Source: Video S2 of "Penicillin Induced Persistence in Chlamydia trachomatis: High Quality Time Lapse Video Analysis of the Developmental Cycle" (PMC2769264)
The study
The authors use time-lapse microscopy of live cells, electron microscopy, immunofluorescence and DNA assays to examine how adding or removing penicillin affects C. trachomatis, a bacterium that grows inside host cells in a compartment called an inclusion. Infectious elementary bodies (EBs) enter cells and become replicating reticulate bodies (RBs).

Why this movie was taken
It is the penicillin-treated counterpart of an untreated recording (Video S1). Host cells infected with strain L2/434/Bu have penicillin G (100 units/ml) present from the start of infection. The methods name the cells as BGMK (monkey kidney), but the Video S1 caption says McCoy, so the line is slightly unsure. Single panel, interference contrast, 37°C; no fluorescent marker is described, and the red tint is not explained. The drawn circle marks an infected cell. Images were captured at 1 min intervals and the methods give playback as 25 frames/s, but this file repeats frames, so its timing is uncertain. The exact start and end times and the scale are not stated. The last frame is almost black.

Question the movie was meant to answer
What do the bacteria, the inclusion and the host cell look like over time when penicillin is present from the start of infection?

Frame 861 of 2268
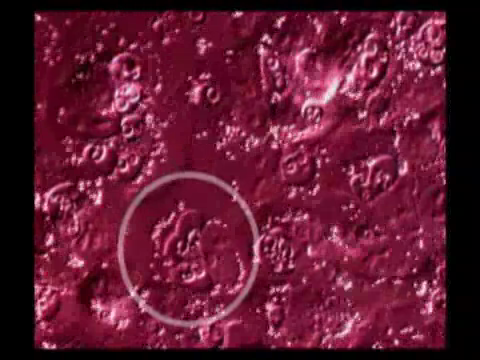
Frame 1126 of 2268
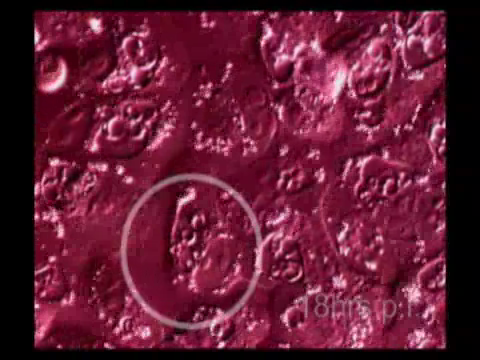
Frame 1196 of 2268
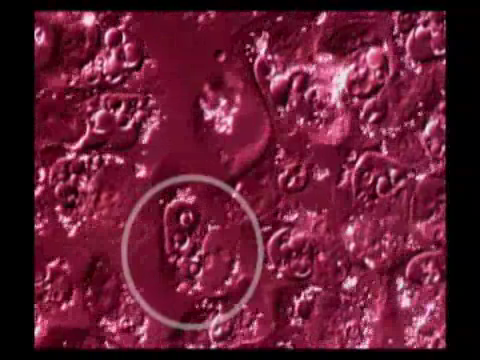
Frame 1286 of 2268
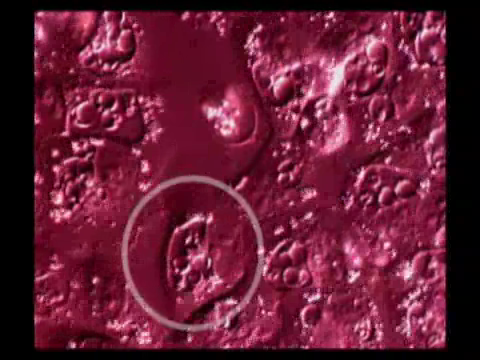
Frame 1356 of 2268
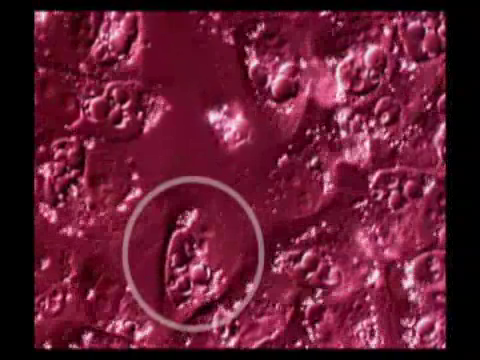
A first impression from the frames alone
An inclusion seems to stall and shrink for hours before its host dies. Frames: a clear bounded compartment with one or two rounded bodies is present from 777 to 1036. It then becomes a small oval (1101 to 1295) and only small bodies remain by 1356 to 1431, while the inclusions to its right and upper right get larger. The same host balls up and blebs at 1489. The notes left the infection status of this host open, but this track suggests it was infected. Inference: the inclusion may have failed or lost volume (bacterial death, membrane leak, host clearance), or a sick host may have stopped feeding it. Rotation or a focus shift is the main alternative.

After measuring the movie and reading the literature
A stalled bacterial compartment before host cell death
In a penicillin-treated culture, one Chlamydia-filled compartment stopped growing while two measured neighbours nearly doubled, then looked smaller and lost its shape about two hours before its host cell died, but rotation in the cell could explain the smaller outline.

What cannot be tested comes first: this is single-plane interference contrast with no marker for inclusion membrane, living bacteria or host death. Volume, rupture and cause are therefore inferences.

Penicillin stops Chlamydia dividing, and the paper says that the swollen bacteria and inclusions keep enlarging. The first reader noticed one inclusion that did not, and the pixels agree. Hour labels give about one frame per minute. One bounded compartment with two, later three, bodies can be followed from about 11 h to 22 h. Its outline stays near 900-1040 px until 18 h and falls to 550-570 px by 21-22 h, while two of two measured neighbours grow 1.8-fold. The fall exceeds fitting error.

The stall is secure; the shrinkage is not. An inclusion of the observed shape, turned end-on, would project about 613 px, close to what is seen. The abrupt phase at 1301-1337 is also weaker than it first looked: contrast falls and then mostly recovers by 1349. Granules in the same host stay sharp meanwhile, so whole-field focus is not the reason, but a depth shift of the inclusion is possible. What returns is smaller and simpler, and does not regrow. The host stays spread for almost two more hours, then rounds and blebs at 1469-1473.

A second host gives a cleaner example. Its single ring-like body halves in contrast within 16 minutes while nucleoli stay sharp; it partly recovers, then fades until the host rounds about an hour later. Of four deaths tracked, that makes one clear case, one ambiguous case and two against, where bodies stay intact until just before death. One further small inclusion stayed visible without this sequence. A rule that stalling predicts death is not supported. The other two movies gave no recognisable case, but nothing was measured in them.

My reading is a failing inclusion in a host that was later to die; a host already sick is almost as likely, and the order of cause is open.

The paper does not report this; its figures show the circled cell, fixed samples and population DNA counts. The nearest known work shows that penicillin-treated bacteria are degraded and stop protecting the host from apoptosis. Average growth slows under penicillin, and inclusion damage before death is known for mutants and natural exit. What is left is a timed sequence in one or two penicillin-treated cells. The decisive test is live imaging in z with leakage and host-death reporters in many cells.

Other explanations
1. Host sick first, inclusion a bystander (0.4). For: the host edge retracts during the abrupt phase and death is common in this field. Against: the host stays spread with nucleoli about 2 h longer. Not excluded.
2. Rotation or depth shift of the inclusion (0.3 for the shrinkage and the abrupt phase; it cannot explain the lack of growth). For: end-on area 613 px, transient contrast dip, neighbour dip at 1333. Against: a steady fall over hours; no re-expansion.
3. Wrong track: under 0.05 to 1313; about 0.2 after 1337, where the small body could be a granule or remnant.
4. All inclusions fade before host death: rejected, 2 of 4 tracked deaths do not. Upper left is crisp to 1785 with lysis at 1789-1793; the circled cell keeps rounded bodies to about 2081 and condenses at 2085-2093.

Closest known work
Nearest: PMC3871543 (opened, passages): penicillin G-treated C. trachomatis takes in lysosomes, loses pre-16S rRNA and stops protecting the host (70.4% against 11.5% apoptotic after staurosporine). Same: bacterial failure under penicillin and a more killable host. Differs: inclusions grew as fast as controls; no single-inclusion stall followed by spontaneous death in the passages read. What is left as new is only that timed sequence in single cells.
PMC4113379 (opened, passages): with 100 U/ml penicillin mean inclusion growth almost stops after 24 h; fixed populations, later stall.
PMC12342332 (opened, passages): CpoS-deficient inclusions are damaged before death, with rupture mostly in dying cells; no penicillin.
PMC5353685 (opened, passages): rupture precedes plasma membrane loss by 15-30 min in untreated late infection.
PMC5349196 (opened, passages): CpoS mutant; rupture at or just before lysis; inclusion preserved in some apoptotic cells.
PMC3866801 (opened, passages): inclusions diminish and are lost after HtrA inhibition; different drug.

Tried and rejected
Splices or repeats. A general fade-before-death rule: 2 of 4 against. Permanent contrast loss in the target: not upheld, contrast returned by 1349. Volume loss proved by area: not upheld, rotation fits. Cell rounding near 905 as another case: infection status unclear. Lower-right cell at 1829-1965: too cluttered. S1 and S3 crops: no paired event recognised, not measured. Literature searches: checks.

